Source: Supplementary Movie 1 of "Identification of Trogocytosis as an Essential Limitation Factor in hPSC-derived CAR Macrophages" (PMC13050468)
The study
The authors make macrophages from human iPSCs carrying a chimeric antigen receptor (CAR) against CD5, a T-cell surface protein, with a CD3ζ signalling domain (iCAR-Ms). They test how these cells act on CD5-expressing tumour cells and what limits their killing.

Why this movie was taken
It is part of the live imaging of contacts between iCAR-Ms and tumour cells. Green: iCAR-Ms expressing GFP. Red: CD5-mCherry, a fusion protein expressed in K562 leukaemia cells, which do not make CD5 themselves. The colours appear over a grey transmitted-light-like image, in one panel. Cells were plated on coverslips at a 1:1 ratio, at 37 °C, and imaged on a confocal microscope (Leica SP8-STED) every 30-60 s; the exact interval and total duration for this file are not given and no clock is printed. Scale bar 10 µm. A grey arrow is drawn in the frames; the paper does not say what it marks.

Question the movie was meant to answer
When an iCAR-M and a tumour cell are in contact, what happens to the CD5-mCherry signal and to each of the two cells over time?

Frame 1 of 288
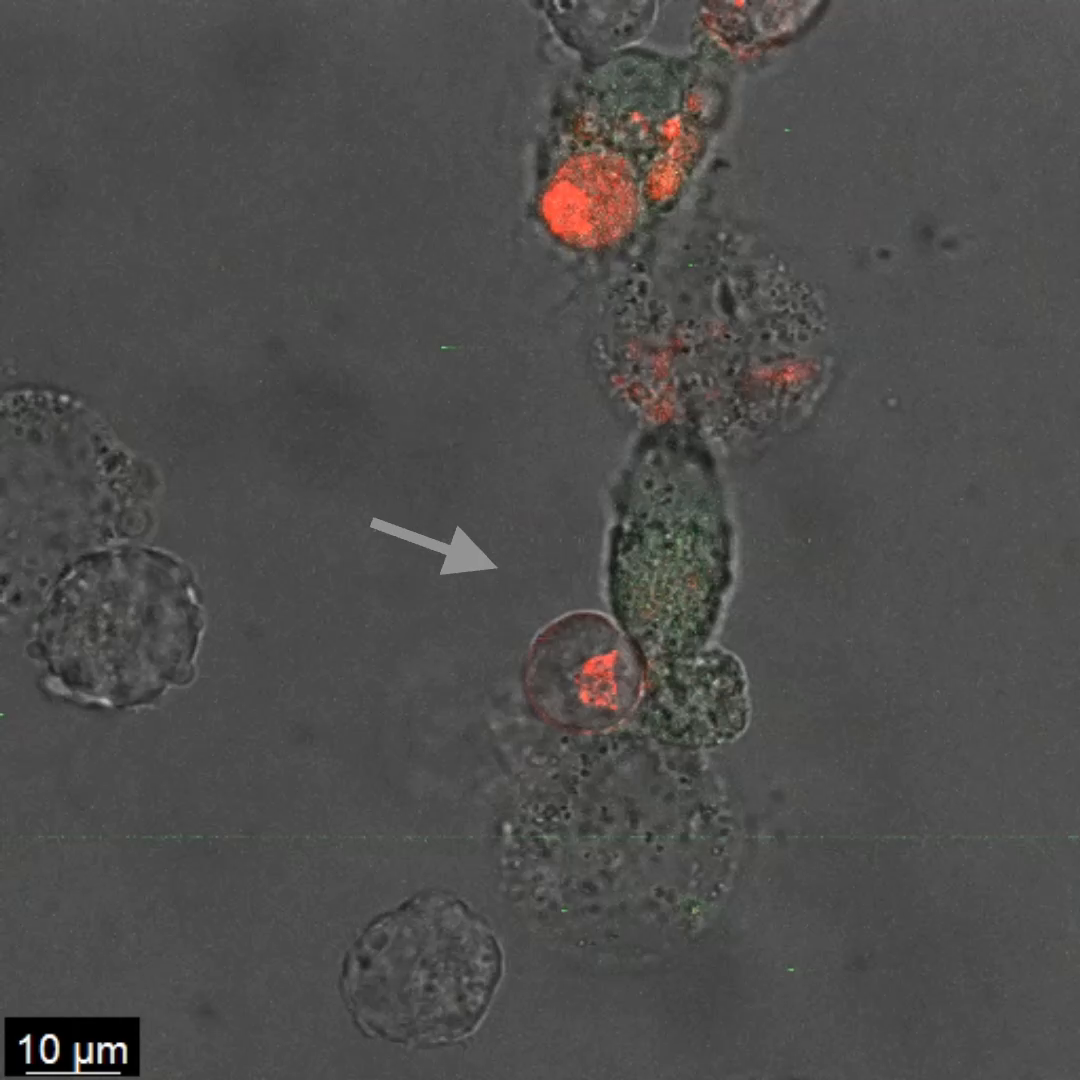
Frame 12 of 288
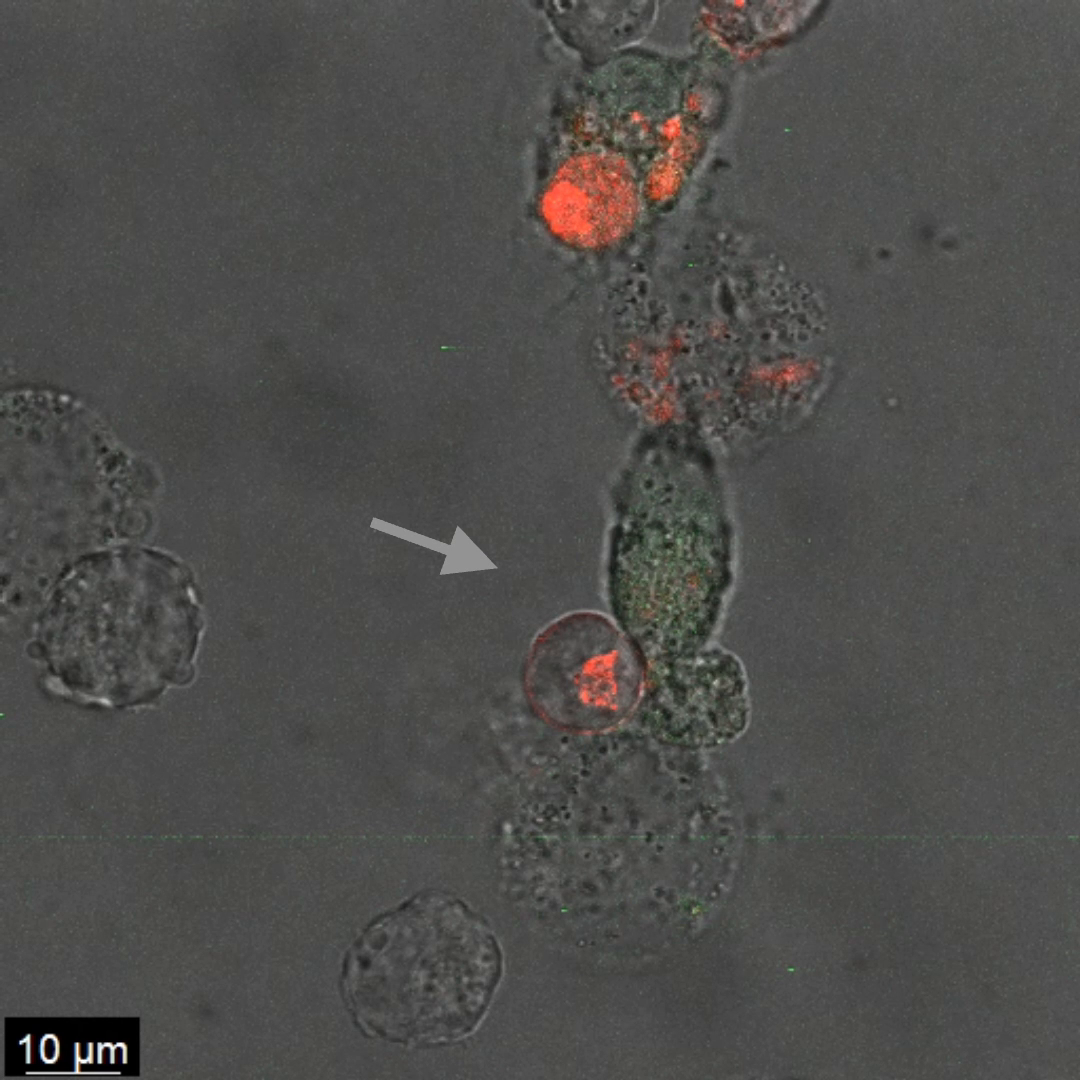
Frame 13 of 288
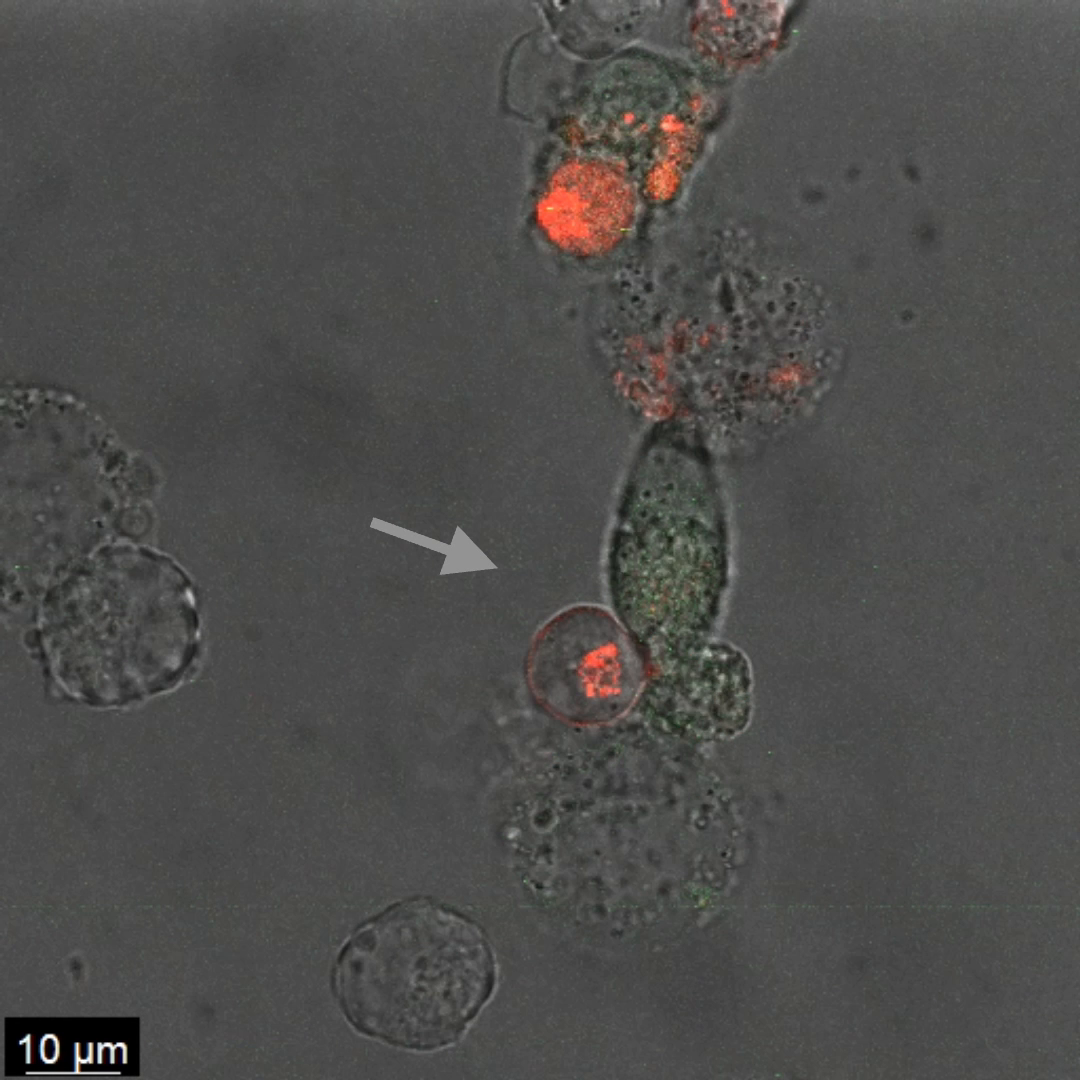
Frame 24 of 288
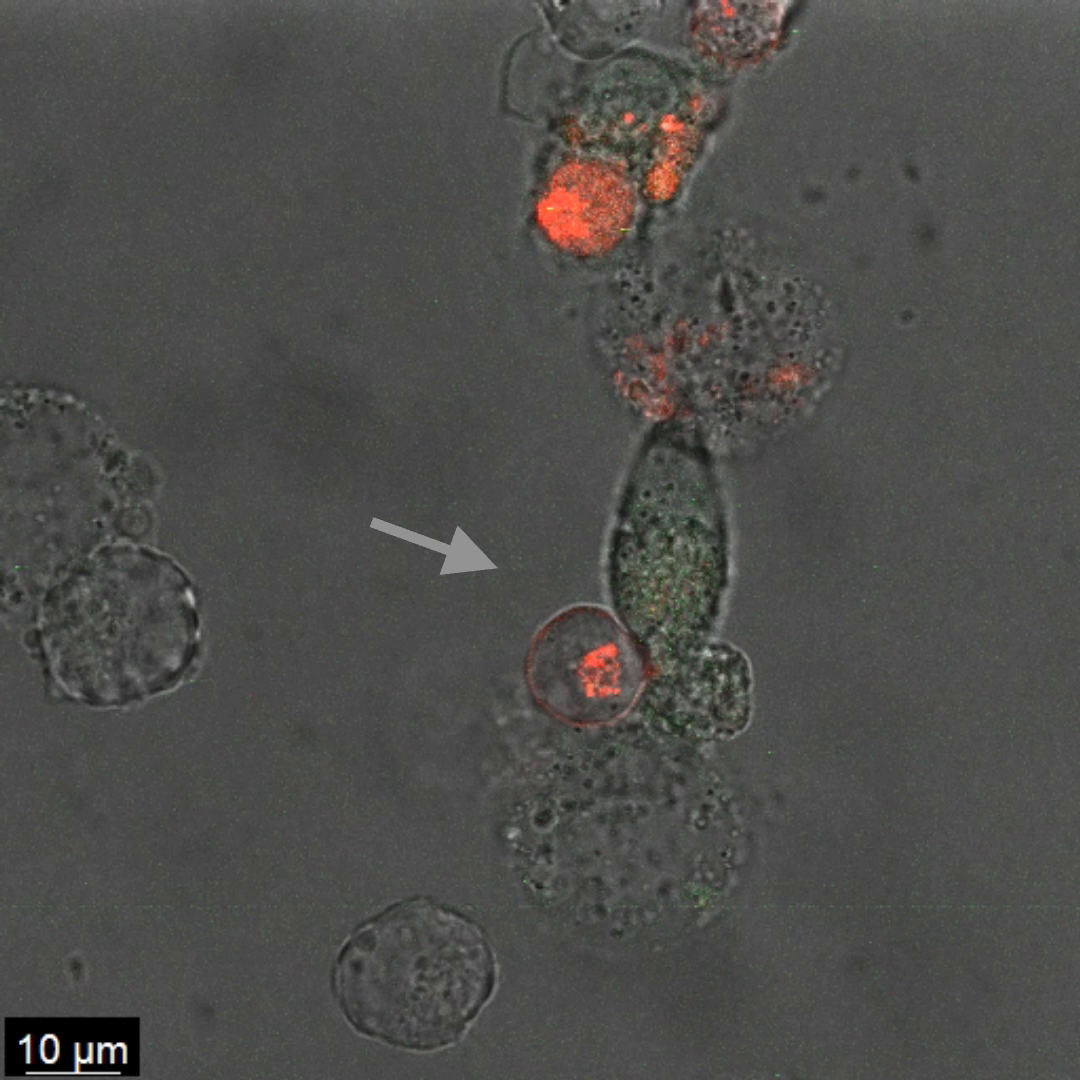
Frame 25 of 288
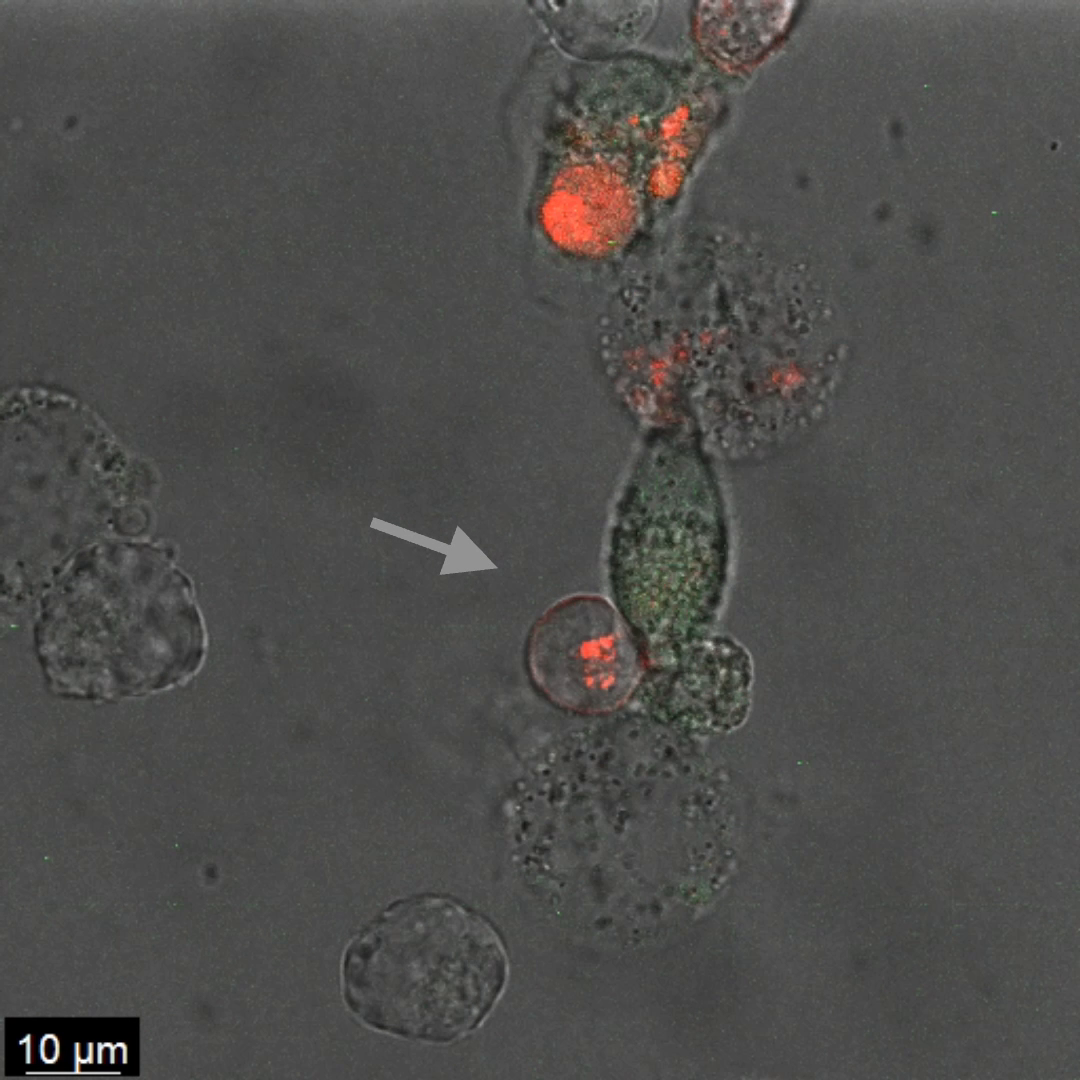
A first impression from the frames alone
The attached target's exposed part loses almost all CD5-mCherry while the cell stays whole, with one partial rebound. Seen: the rim and bright internal cluster of frames 1-25 dim from about frame 37-49, are nearly gone by frame 73, return in part at frames 181-185 as the target backs out, then almost vanish to frame 281. The target remains smooth and unruptured. A second CD5-mCherry cell in the same field keeps its signal, so bleaching alone does not fit. Inference: this suits antigen loss by trogocytosis or internalisation, with a living, less visible target left behind. The rebound and the joint fading of the internal cluster show that the optical plane also contributes. Both causes may act together.

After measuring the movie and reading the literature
Tumour cell dims mostly by leaving focus
One tumour cell held by an engineered macrophage seems to lose its red CD5 marker, but it also goes out of focus as it dims, so this single-plane movie cannot show that the marker was stripped off.

What could not be tested comes first: the movie is one confocal plane with no reference dye, so the total CD5-mCherry of the arrowed cell is unknown. Everything about cause below is inference from 1 target at 24 time points.

The dimming itself is real. The cell begins with a red rim and bright internal pool. Both fade from about frame 37, are nearly gone by 73, return partly in one exposure at 181, and almost vanish by 217, while the cell stays round and whole. Other red objects in the field keep or gain signal, so bleaching does not explain it.

The best explanation is movement out of the plane (about 0.75). As the rim fades, the cell's transmitted edge blurs from a thin line to a dark band about 18 px wide. Red turns from a ring into a filled patch and then a smaller patch inside the visible outline, as when a section slides from a sphere's equator to its pole. The internal pool, which surface nibbling should spare, disappears too. The macrophage's in-plane red does not grow (116k, 94k, 98k) while the target's disc loses over 200k. In Movie 2 one attached target dims from 120k to 68k and then recovers fully.

Several measurements weaken this. Blur and red do not follow each other between frames 61 and 181 (rho -0.04), and a second CD5 cell keeps its rim despite a milder halo. That second cell shows another process: red at its macrophage contact rises from 21-25 to 28-35 while the far side falls from 11-12 to 7-9. Gathering at the contact may therefore also help to empty the arrowed cell's exposed side, although its own near half falls from 32 to 8-12 with no bright contact cap. Late red puncta in the macrophage leave minor transfer open. In Movie 3, without a CAR, one cell's brightest pixels fall from 70 to about 40 but its summed red shows no trend.

The paper presents this movie as stripping and internalisation and states fixed planes in Methods; I found no trace or depth control. Its broader case rests on flow cytometry and a signalling-dead CAR and is not challenged. Nearest opened work, PMC3022012 and PMC12716991, used volumes or reference markers. Nothing biologically new remains; z-stacks with a CD5-independent dye would decide.

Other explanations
A. Trogocytosis removes most of the antigen in this interval (about 0.10). For: authors' legend; flow evidence; late rise of red macrophage pixels above threshold, about 240 to 576. Against: internal pool vanishes, partial return, no summed macrophage gain in plane.

B. CD5 gathers at the contact and empties the far side (about 0.10 as main cause; more likely as a companion). For: in the second target, 1 of 1 measured, contact-side red rises from 21-25 to 28-35 while the far side falls from 11-12 to 7-9 (image; hand-set centres). In the arrowed cell the far edge also empties first. PMC3022012 reports the same for rituximab/CD20. Against, in the arrowed cell: its near half falls from 32 to about 12 by frame 49 and 8-12 later, with no bright contact cap; the cluster also fades.

C. Endocytosis or degradation in the target (0.02). Against: the internal pool fades rather than fills.

D. Bleaching, rescaling or splicing (0.03 together). Bleaching opposed by checks, but Movie 3's peak pixels do fall. Background flat at 74-76.

Whole-field focus drift is a possible contributor, not separate from the main account: one round neighbour's sharpness falls 12 to 7.

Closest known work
Nearest opened: PMC3022012. Same: macrophages take surface antigen (rituximab/CD20) from B cells, antigen gathers at the interface, puncta enter the macrophage. Differs: antibody/Fc receptor system, confocal volumes and a membrane dye.
PMC12716991 (opened): surface plus volume markers separate trogocytosis from phagocytosis of Jurkat cells; surface bites lack the volume marker. The reference marker missing here.
PMC13050468 (source, opened): same claim, supported by flow; I found no measurement of this movie.
PMC9252916 (not opened): low-affinity CAR-T, reduced trogocytosis. PMC7318612 (not opened, abstract): z-motion artefacts in single-plane imaging.
Left as new: nothing biological; only the caution about this one movie.

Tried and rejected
Bleaching as the cause. Repeated frames: only 24 real images. In-plane mass balance: no macrophage gain, though one plane cannot close the balance. Red rise at the macrophage top (1.4 to about 5.5) goes with green (7.5 to 14) and a fall at its right side: not clean transfer. Halo as a quantitative depth gauge: failed for frames 61-181. First polarity test of the second cell used misplaced centres and was replaced by a check. Movie 3 box sums in a check swing with background and were replaced by a check. Circle fits are unreliable late (R 39-58 px) and for the second cell, which is cut by the frame edge. Against stability in Movie 2: its left K562 falls from 495k to 327k, cause unknown.

